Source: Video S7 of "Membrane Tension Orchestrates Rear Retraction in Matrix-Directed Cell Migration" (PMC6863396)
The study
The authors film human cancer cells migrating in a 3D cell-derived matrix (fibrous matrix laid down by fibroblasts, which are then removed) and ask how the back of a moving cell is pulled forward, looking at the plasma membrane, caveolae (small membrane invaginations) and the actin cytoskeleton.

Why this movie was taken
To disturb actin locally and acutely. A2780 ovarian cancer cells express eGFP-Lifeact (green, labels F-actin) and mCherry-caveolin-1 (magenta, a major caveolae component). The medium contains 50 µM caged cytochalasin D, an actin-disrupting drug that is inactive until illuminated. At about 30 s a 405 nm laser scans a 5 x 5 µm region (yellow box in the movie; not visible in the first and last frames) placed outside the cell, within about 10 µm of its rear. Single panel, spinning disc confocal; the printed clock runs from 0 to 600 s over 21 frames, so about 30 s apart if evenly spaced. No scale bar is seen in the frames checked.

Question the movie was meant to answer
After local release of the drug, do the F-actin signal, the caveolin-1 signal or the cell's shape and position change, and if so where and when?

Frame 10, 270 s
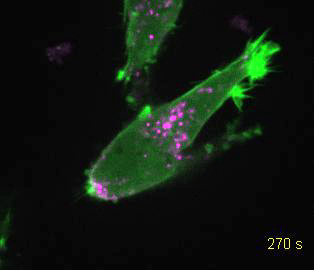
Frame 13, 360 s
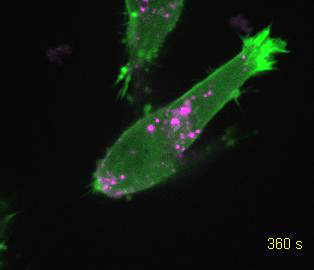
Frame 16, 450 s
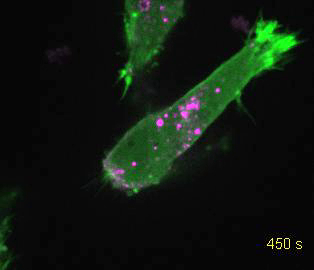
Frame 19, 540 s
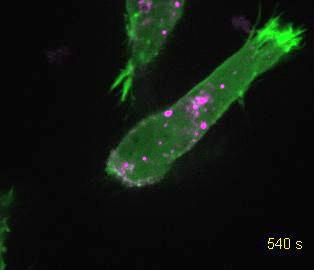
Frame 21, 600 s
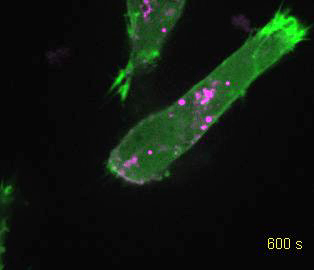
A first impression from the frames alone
Caveolin-1 compartments become fewer and larger, some apparently ring-like, in both cells. Frames: many small central puncta give way from about 330 s to fewer, larger bodies. Some look hollow late in the movie, and the neighbour holds a ring-like caveolin-1 structure from about 390 s. Established: branched actin helps endosomes divide and sort, and disturbing actin can enlarge or cluster them. Inference: released drug may have reached internal membranes of both cells, so the central pool is a second slow drug target and not an inert reference. Fusion of caveolin-1 carriers arriving from the surface, overexpression, macropinocytosis or light stress could also do it.

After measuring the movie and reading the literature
Inner caveolin spots brighten; growth not shown
In the one main cell filmed after an actin-breaking drug was released behind it, a few inner caveolin-1 spots brighten and the count falls slightly late on, but true growth is not shown, the neighbouring cell shows no such change apart from one ring, and a drug effect cannot be tested from this movie.

The tests that would decide this claim cannot be run here: there are no z-stacks, unclipped images, compartment markers or drug-free light-only movie. What follows is one main cell and part of one neighbour.

Caveolin-1 marks surface pits at the cell's rear and a pool of internal carriers ahead of the nucleus. The first reader saw that pool become fewer, larger, sometimes hollow bodies in both cells from about 330 s.

In the main cell, something real brightens. The five brightest bodies widen at half maximum from about 2.3 to 2.9 pixels in a step at 300-330 s and carry more signal. Two untreated recordings fluctuate without such a step. But true enlargement is not shown. Late bodies are clipped, and a spot of fixed size widens equally as it brightens past the clip. Fits ignoring clipped pixels find no significant growth, though they omit many clustered bodies. One large body was present well before 300 s, and some giant bodies are clusters that separate again.

The count does not fall when claimed: it is unchanged at 300-420 s and drops by about a sixth at 450-600 s, significantly only at the two lowest thresholds. Over the movie the cell narrows and central signal falls by a third, so bleaching or focus loss may remove dim spots.

The neighbour does not follow: its puncta change in neither number nor size. It does hold one real ring, caveolin-1 around a hole that excludes Lifeact, appearing around 330-360 s. Cut by the image edge, it may have formed or entered focus. No main-cell body is demonstrably hollow, though clipping could hide a lumen.

The drug as cause is untested. The paper's controls, one cell each, lean against a simple effect: light alone leaves a compact, granular pool, and cytochalasin D everywhere leaves many central spots over 300 s.

The paper reports and plots only the rear, using the centre as reference. Fig. 7H shows this cell with fewer, brighter but compact central spots at 10 min, without comment; its model has no internal pool. The nearest paper, PMC8800513, already reports fewer, larger CAV-1 vesicles when formins are blocked; actin depolymerisation enlarges endosomes, and Cav1 carriers merge after wounding. If real, this would be a fast, local case of known behaviour in one cell. A modest caution remains (inference): the central reference brightened in places in the published example.

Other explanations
1. Cytochalasin D reached internal membranes and promoted merging: about 15%.
For: onset after uncaging; known direction for actin loss (PMC8800513, PMC3380866, opened).
Against: the neighbour's puncta do not change, though it is farther away; bright F-actin persists at the main cell's front; Fig. S7F, cytochalasin D everywhere, keeps many central spots over 300 s with no rings (1 cell, 2 stills, unclear zero time).
2. Rear caveolin-1 feeds the pool: about 10%.
For: the rear loses signal and spots appear between rear and nucleus from about 300 s.
Against: central signal falls; no spot was followed from rear to pool.
3. Light stress, overexpression or macropinocytosis: about 5% for the main cell; plausible for the ring, whose lumen excludes Lifeact.
Against: the light-only control, Fig. S7H, stays compact and granular at 10 min (1 cell).
4. Ring as compression artefact: rejected; it persists over frames with matching dark green, unlike the checkerboard at bright puncta.

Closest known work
Nearest: PMC8800513 (opened): formin inhibition, formin knockdown or soft matrix gives fewer, larger, slower, clustered CAV-1 vesicles in U2OS cells. Same marker and direction; differs in perturbation and cell type. Left as new, if real: a response within about 5 min of local cytochalasin release in a migrating cell, seen in 1 cell.
PMC3380866 (opened): latrunculin A for 10 min enlarges transferrin endosomes, and WASH domains coalesce. Not caveolin-1.
PMC3776555 (opened): after membrane wounding, Cav1 carriers merge into larger compartments within 60-180 s; cites larger endocytic vesicles in wounded cells after cytochalasin D. Different trigger.
PMC7307772 (abstract only): caveolin-1-labelled vacuoles in endothelial cells.
PMC5144149 (abstract only): overexpressed Cav1-GFP forms perinuclear aggresomes, a caution for this pool.

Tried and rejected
"In both cells": rejected for number and size, as the neighbour is flat. Fall in number at 330 s: rejected; main-cell counts at 300-420 s equal the earlier ones. Whole-cell low-threshold counts: edge peaks and the drawn box in frame 2 inflate them. Fixed-threshold areas: noisy, no consistent trend. Hollow main-cell bodies: none found, though the method does see the neighbour's ring. Counting control: high-threshold peaks rise from 12-17 to 91 across Y-27632 treatment, so large changes are detected. Automatic ring centres before frame 18 were wrong and discarded; ring timing uses the dark-green patch. Search for the caged cytochalasin source found nothing relevant.

